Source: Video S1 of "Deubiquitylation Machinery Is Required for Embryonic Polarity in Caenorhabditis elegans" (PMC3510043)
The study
The authors remove putative deubiquitylating enzymes, including MATH-33 and USP-47, by mutation or RNAi, and examine how the one-cell C. elegans embryo sets up its anterior-posterior axis, looking at PAR proteins, cortical myosin and the centrosome.

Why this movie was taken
It is the wild-type control for a companion movie (Video S2) of a math-33 mutant treated with usp-47 RNAi. The embryo carries NMY-2::GFP (green), which marks the heavy chain of non-muscle myosin II. Single panel, live confocal stacks, one time point roughly every 30 s during the period when polarity is established; stage cooled to about 15-16 °C. The related figure uses maximum projections of sections through the cortex; that the movie does too is likely but not stated. No clock or scale bar is visible in the frames supplied. The paper's figures put anterior at the left; this is not stated for the movie. The caption notes evident photobleaching, so overall dimming is partly technical.

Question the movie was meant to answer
How is myosin distributed at the cortex of a control one-cell embryo, and does its pattern or position change over time?

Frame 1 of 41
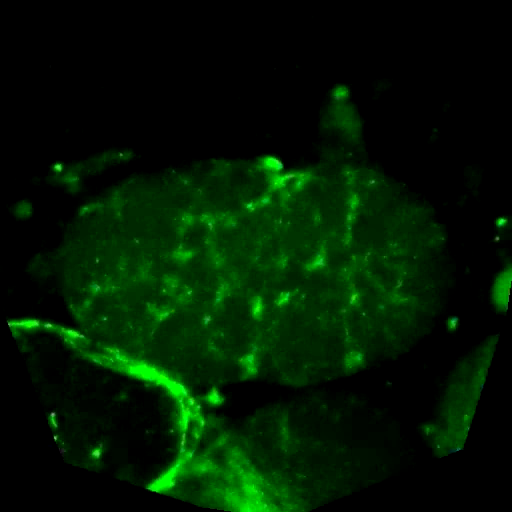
The one-cell embryo carries a contractile actomyosin cortex just beneath its membrane, and NMY-2::GFP reports where the myosin II heavy chain gathers in it. In wild-type zygotes, other work shows that RhoA signalling keeps this cortex contracting in pulses, as myosin clusters into foci that pull on actin and then disperse. After meiosis, a cue from the sperm-derived centrosomes lowers contractility at the nearby cortex, which becomes the posterior. The tension imbalance drives cortical flow toward the anterior, helping carry PAR-3, PAR-6 and PKC-3 there while PAR-2 and PAR-1 occupy the posterior. This control sets the normal pattern and timing of myosin redistribution, against which loss of MATH-33 and USP-47 can be judged.

Here the cortex looks contractile but not yet clearly polarized: myosin forms patches and short strands separated by dimmer cortex, and reaches toward both ends. The coarsest clusters lie in the middle, with finer strands toward one pole, but neither pole has an obvious myosin-free cap. Foci aligned across the short axis probably mark shallow ruffles where the cortex folds inward. The embryo is therefore probably before, or at the very start of, symmetry breaking. The intense curved band belongs to neighbouring material, outside this embryo's cortex.

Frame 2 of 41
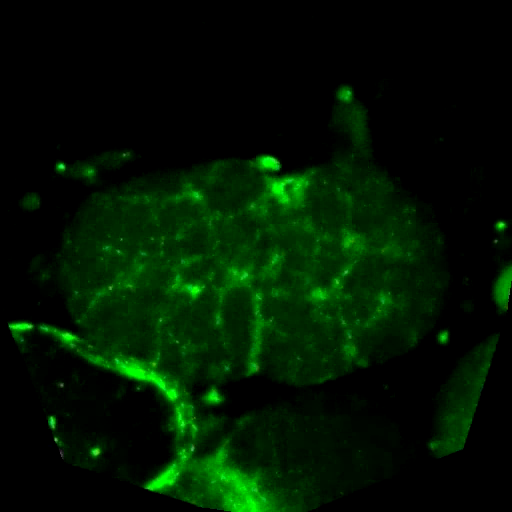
The cortex is remodelling its myosin network within one interval of roughly 30 s, as expected for pulsed contractility, but it has not broken symmetry. Most foci from the previous frame cannot be matched to present ones. The row that crossed the short axis toward one pole has broken into scattered patches, while mid-embryo myosin now forms a long transverse strand running to the cell edge. The edge is slightly indented where the strand ends, which supports the earlier idea that such strands mark shallow ruffles, with myosin probably pulling the surface inward. Near the opposite edge, myosin has gathered into a dense, ring-like cluster.

In other studies of wild-type zygotes, RhoA-driven foci assemble and disperse over tens of seconds, so sampling this sparse cannot separate local turnover from movement of the network. Strands and patches still extend toward both poles, with no consistent shift toward either, so contraction looks locally strong but not yet directed along the axis.

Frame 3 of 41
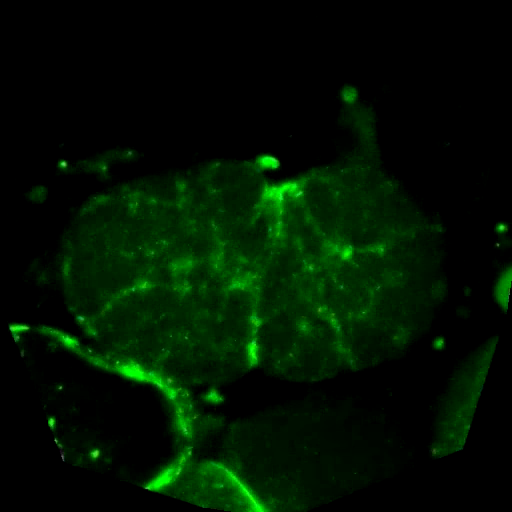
The cortex is now holding some myosin in place at mid-embryo while the rest of the network keeps turning over. The transverse strand from the previous frame survives, with its myosin now densest at the end that meets the indented edge. Across the short axis, the ring-like cluster has condensed into a compact band lining a clearer notch, with strands reaching inward from it. Myosin gathering where the surface dips fits local contraction folding the cortex inward, although a fold also stacks more membrane and cortex into a projection and so looks brighter.

The two opposed ingressions could be ordinary ruffles or an early pseudocleavage furrow; they have not joined into one continuous band, so I cannot yet tell. Elsewhere, scattered patches toward one pole have resolved into a bright node with a side strand and a separate strand nearer the edge. Myosin still reaches toward both poles, so there is no convincing clearing or directed flow.

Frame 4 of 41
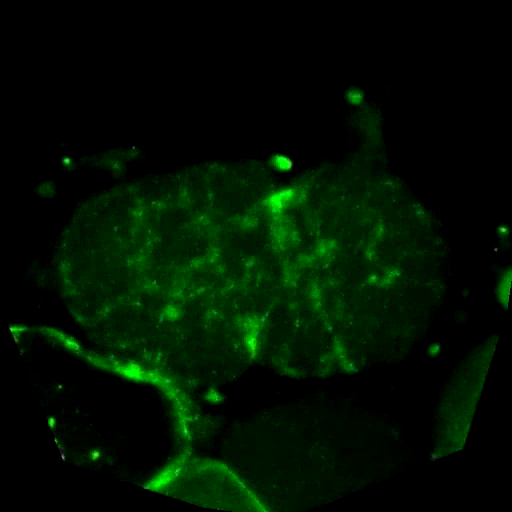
The cortex is keeping its two mid-embryo ingressions while replacing much of the myosin network around them, so contraction persists at these sites. At one notch, myosin has drawn from a branched band into a compact wedge lying slightly deeper in the cell, which fits continued inward pulling. At the opposite notch, the long strand has lost its inner part, leaving a short cluster that tapers toward the indentation.

Between the notches, myosin forms broad, separate patches rather than a continuous ring. Persistence over this interval slightly favours an early pseudocleavage furrow over brief ruffles, but it is not unique to the notches: farther along the axis, a strand running to the cell edge also survives and sharpens. In the same half, the bright node and its side strand are gone and new clusters lie nearby; sampling at about 30 s cannot tell whether they moved or reassembled. Foci still occupy both halves and reach toward both ends, so local turnover is evident but cortical flow toward one pole is not.

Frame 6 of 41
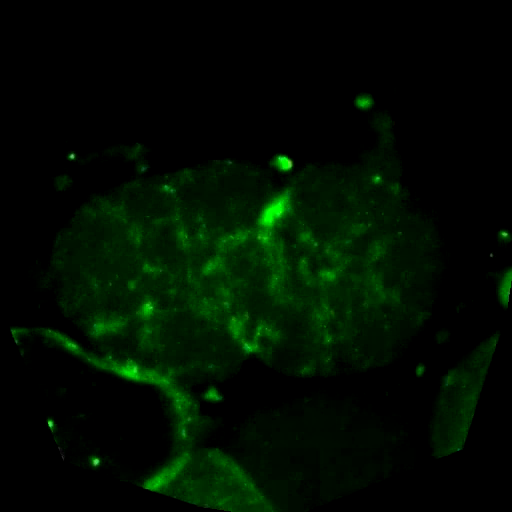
The cortex is deepening its two opposed mid-embryo ingressions over about a minute, so contraction there is outlasting the surrounding turnover. At one notch, myosin condenses into an intense oblique bar that moves further into the cell, probably carried by the folding cortex, though stacked membrane could add brightness. At the other, the wedge opens into a forked cluster straddling the tip of the indentation, which stays sharp. Strands fan inward from the first notch but rearrange and do not form one continuous band linking the two. The sustained pairing strengthens the case for an early pseudocleavage furrow over brief ruffles.

Toward the presumed posterior, the discrete clusters and the edge strand break into fainter, diffuse patches, while compact foci remain in the other half. This could be the first loss of posterior contractility, but pulsing and photobleaching could also explain it. Myosin has not cleared from that half, and directed flow remains undemonstrated.

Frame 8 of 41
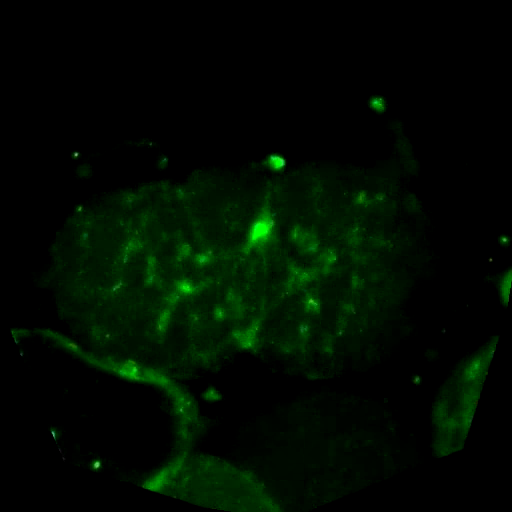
The embryo shows its first one-sided loss of myosin, at the presumed posterior tip. Signal there falls by more than half over this minute, while the anterior third loses about 4% and the anterior tip about 11%, so bleaching cannot explain it; the tip curving away from the imaged sections still could. Clearing has therefore probably begun at the pole. Farther forward, posterior myosin has re-formed discrete foci, so the earlier fading there was probably mostly pulsing.

Meanwhile one mid-embryo ingression is drawn further in: its oblique myosin bar rounds up into a compact knot that moves inward and, by nearly as much, toward the presumed anterior. A faint tail still joins it to the cell edge, as expected if the knot sits at the tip of a narrow fold. At the opposite notch, the forked cluster first becomes an oblique chain reaching into the posterior half, then contracts to a broad patch as the notch grows blunter. Thin, faint strands run between the two sites but do not form a continuous band. Anterior foci show no forward shift, and matching of posterior foci between frames is too weak to prove flow, so the knot's movement alone does not establish anterior flow of the whole network.

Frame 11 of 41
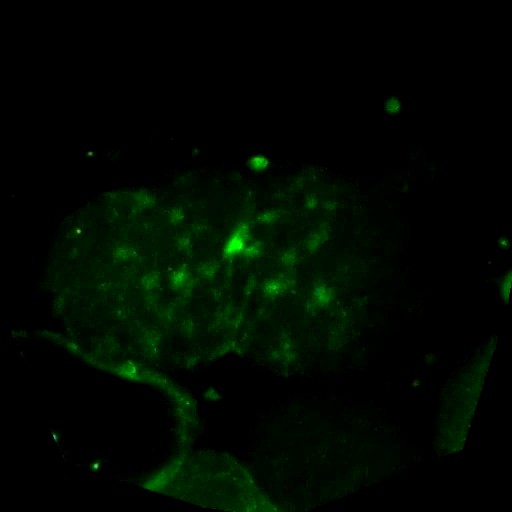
The embryo is breaking symmetry: its posterior cortex loses myosin while the remaining network moves toward the anterior. Over about 90 s the posterior tip becomes nearly free of signal and the posterior third loses about 40%, while the anterior third loses under 10%. Bleaching should not be this one-sided, although a posterior cortex moving out of the imaged sections could add to the dimming.

Cortical flow is now evident, and it is graded. Foci posterior to the knot shift anteriorly by at least 3% of egg length per frame (roughly 3-5 µm/min if the egg is about 50 µm long), those at mid-embryo by much less, and those in the anterior half hardly at all. The anterior edge and the neighbouring material also stay nearly still, so neither stage drift nor a shift of the whole cell explains it. This speed gradient fits a cortex drawn away from a weakened posterior, probably through the centrosomes, and resembles the steep gradient measured in other wild-type zygotes [PMC13630317].

A myosin strand also extends from the blunter notch toward the knot and lasts through the interval before fading. It could link the ingressions into an early pseudocleavage furrow, but in other wild-type zygotes that furrow appears about 7 min after symmetry breaking [PMC13630317], so deep ruffles are at least as likely.

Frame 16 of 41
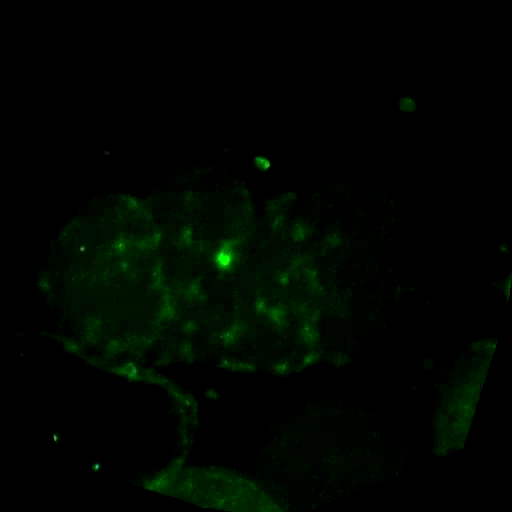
The embryo is extending its myosin-poor posterior domain over about 2.5 minutes, while the anterior cortex continues to contract and fold. Faint posterior myosin reaches well toward the tip at first, then the network retreats to a clearer edge posterior to the knot. Cortical flow contributes: foci posterior to the knot keep shifting anteriorly by about 2-4% of egg length per frame, while anterior foci hardly advance. The flow also has a sideways part. Posterior foci drift across the short axis toward the knot's edge and anterior foci drift away from it, which fits the chiral counter-rotation of the two halves known in other wild-type zygotes [PMC4269833].

The knot first moves deeper, then mainly anteriorly, rounding up as its tail to the cell edge fades. Its fold remains open at the surface, consistent with sustained inward pulling, although the anterior cortex's sideways drift has the same direction and may carry it. The opposite notch flattens and the strand linking the two sites is lost, which weakens the reading of the pair as one pseudocleavage furrow; the knot may instead belong to a persistent one-sided ingression. Farther anterior, a new notch develops with a broken myosin strand running inward, so strong contraction is still dividing the anterior surface into lobes.

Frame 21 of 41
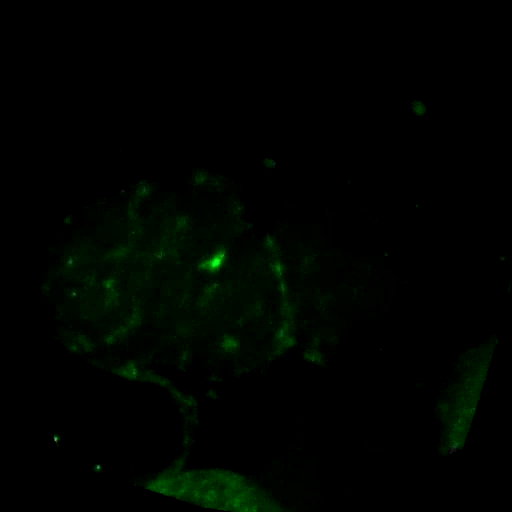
The embryo is gathering myosin at the boundary between its contractile anterior and myosin-poor posterior into a narrow transverse band, probably the pseudocleavage furrow. Scattered patches posterior to the knot align over about 90 s, then sharpen into a nearly continuous line across much of the short axis, which shifts slightly anteriorly as it narrows. One end of the line meets the cleft beside the knot's lobe and the other a small indentation, as a furrow would.

Flow converges here: cortex around and behind the line still advances by about 2-3% of egg length per frame, while cortex in front of it advances by under 1%. That supports compression as the cause. In other wild-type zygotes, flow aligns actin into this furrow without a local rise in myosin [PMC5117871], so compaction or folding is more likely than fresh recruitment. The band forms about 6 min after posterior clearing began, close to the roughly 7 min reported elsewhere [PMC13630317]. It is a better candidate for the furrow than the earlier paired ingressions.

The knot creeps only a little anteriorly while its rounded shape draws out into an oblique wedge, so it is probably a separate, long-lived fold. Posterior cortex retains faint patches and one edge cluster beside the band, so clearing is incomplete. The two halves keep drifting sideways in opposite senses.

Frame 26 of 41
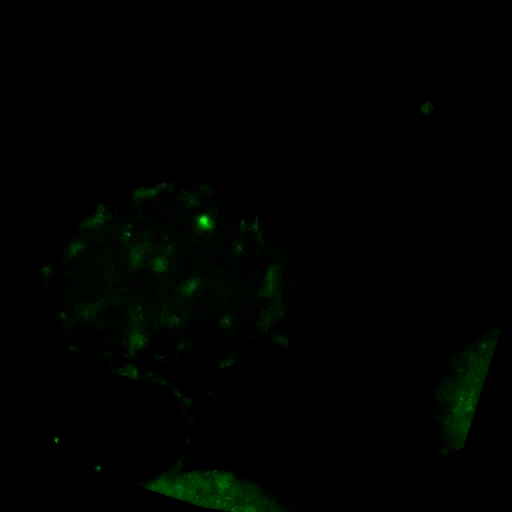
The embryo now confines nearly all its detectable cortical myosin to an anterior domain, while the narrow transverse band at the boundary comes apart. The band first thins, then splits into roughly parallel broken rows after about a minute. These regroup as broader patches, leaving short segments that shift anteriorly as the faint posterior foci vanish. One posterior focus appears briefly and is gone by the next frame. Anterior foci persist under the same bleaching, so clearing probably combines anterior flow with disassembly.

The band's loss of alignment suggests the pseudocleavage furrow, if that is what it was, formed only weakly or is already relaxing.

The cortex also rotates. Foci at mid-embryo and at the boundary drift toward the knot's edge, faster toward the posterior, while foci nearest the anterior drift the opposite way, in keeping with the counter-rotating flow of other wild-type zygotes [PMC4269833]. This probably carries much of the knot's movement back toward its cell edge, since surrounding foci travel the same way at somewhat lower speed. The knot's tail shortens, it rounds up and the notch nearby becomes shallower, so unfolding as tension falls may supply the rest. Anterior myosin increasingly forms separate foci rather than long strands, which fits ongoing turnover with fewer sustained folds.

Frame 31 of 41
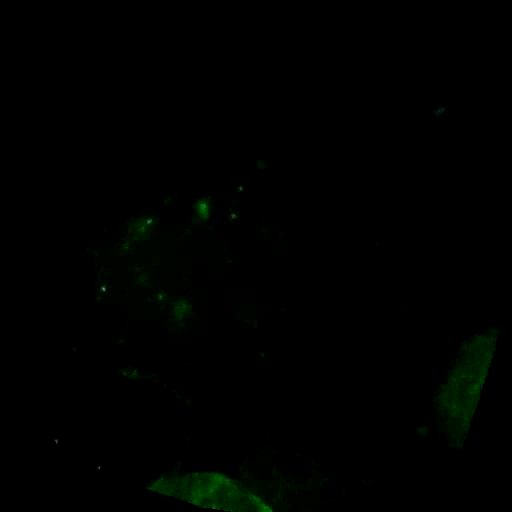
The anterior cortex stops flowing forward and reverses, probably as the embryo leaves the establishment phase of polarity. Foci move anteriorly for the first minute. Over the next 90 s the anterior foci and the knot shift back toward the posterior, and the anterior margin of the signal withdraws by about a tenth of the egg's length. Posterior-to-anterior flow would not produce this; the compressed anterior cortex may be relaxing, or the cell may be rounding away from the anterior eggshell.

Remnants of the transverse band go first, reduced to faint scraps within about a minute, which fits a pseudocleavage furrow that has relaxed. In other wild-type zygotes, cortical tension falls shortly after the furrow forms, and ruffles, furrow and foci disappear [PMC13630317]. Pulsed assembly still works at first: anterior myosin gathers into fewer clusters nearly twice as bright as before, against continuing bleaching.

Those clusters then lose about half their brightness, but a spot on the rim just outside the embryo dims just as much, so bleaching could account for most of this fading. The knot stays brightest and near its cell edge. The posterior does not regain detectable myosin.

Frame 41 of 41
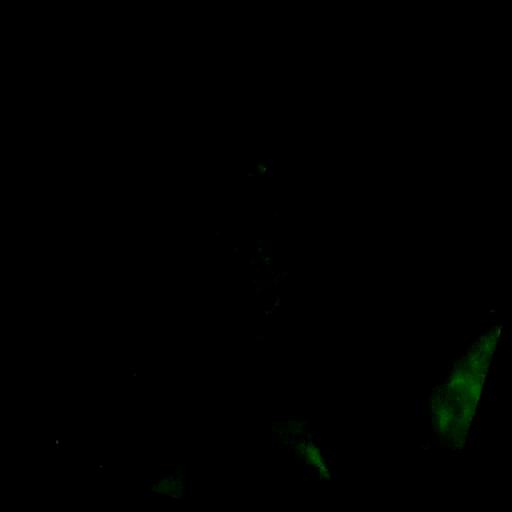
The embryo now loses its coarse anterior clusters faster than bleaching allows. Within about a minute they drop by more than 80%, while the knot, the round body beside the embryo and a spot on the adjoining rim lose less than a tenth. Large myosin assemblies are therefore probably being taken apart, unless that patch of cortex has moved out of the imaged sections. Fine, faint puncta briefly speckle the anterior, which fits relaxation of the cortex after the flow phase in other wild-type zygotes, but these then sink below detection. Neighbouring embryonic material brightens into strong myosin patches at the end, so imaging can still detect strong assemblies; bleaching or depth may hide a weak cap here.

The knot outlives the rest. It holds position for about 90 s, then drifts posteriorly toward mid-embryo by nearly a tenth of the egg's length, shrinking until it vanishes at the end. Nearby spots stay put, so local cortex probably moved posteriorly, continuing the earlier reversal. Faint puncta appear within about 30 s and persist in a loose row across mid-embryo, possibly the edge of the anterior domain or an early cytokinetic zone; no ingression shows which. The posterior never regains detectable myosin, but polarity itself can no longer be judged from this signal.

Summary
Myosin II pulls on cortical actin in the one-cell embryo, so uneven contractility can move the cortex along the axis. In other wild-type zygotes, centrosomes lower contractility at the posterior, and the resulting anterior flow helps segregate PAR proteins; neither was imaged here.

Assuming 30 s per frame, myosin foci and strands first turned over across both halves while the surface folded (0-1.5 min, frames 1-4). From about 3 min the posterior tip lost myosin, and by 5 min (frame 11) posterior foci were flowing anteriorly at several µm/min (taking the egg as about 50 µm long) while anterior foci hardly moved. The myosin-poor domain then spread, the two halves drifted sideways in opposite senses, and by about 10 min (frame 21) myosin aligned in a narrow transverse band where flow converged, probably a pseudocleavage furrow. The band broke up by about 12.5 min, leaving anterior foci. From about 13.5 min the anterior cortex shifted back posteriorly, and between 15 and 16 min its coarse foci collapsed. Only faint mid-embryo puncta remained at 20 min (frame 41).

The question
Control myosin does change pattern and position. It begins as a coarse network of foci and strands reaching toward both poles (frames 1-4), clears progressively from the presumed posterior (frames 8-16), and becomes confined to the anterior with a boundary band (frames 21-26). Coarse foci then disappear (frames 31-33).

The movie answers the question clearly for distribution, but only partly for mechanism. Regional movement of foci shows that flow contributes, but sampling at 30 s cannot say how much clearing is transport and how much is local disassembly. Bleaching is severe: the embryo's mean signal falls about 40-fold by frame 31, and the companion mutant embryo fades along nearly the same course, so overall dimming says little about the genotype. Without a centrosome or PAR marker, the cue and the polarity itself are inferred. One embryo also cannot establish normal variation or the effect of MATH-33 and USP-47.

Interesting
1. One myosin knot forms in a fold, moves inward and anteriorly, then returns toward its edge and outlasts other foci. Surrounding foci drift sideways with it, the two halves in opposite senses, like the counter-rotating flow known in other zygotes [PMC4269833]. Cortical rotation may therefore carry much of its path. I am confident of its persistence and the drift, but not of its origin; the round body beside it could be a polar body. Membrane and polar-body markers with fast three-dimensional imaging would test this.

2. Scattered patches align into the boundary band within about 90 s, then split into parallel rows. Cortex around and behind the band moves anteriorly faster than cortex in front of it, so compression probably aligns the network, as shown for actin elsewhere [PMC5117871]; I am moderately sure. Imaging actin and myosin every few seconds, with laser cuts to measure tension, would separate compression from local recruitment.

3. Coarse anterior foci collapse by more than 80% within a minute while the knot and nearby spots barely dim, just after anterior flow reverses. This suggests a timed fall in contractility, with moderate confidence because the cortex may also have left the imaged sections. Low-dose imaging with a RhoA activity reporter and a cell-cycle marker, including embryos first exposed at late stages, would test it.

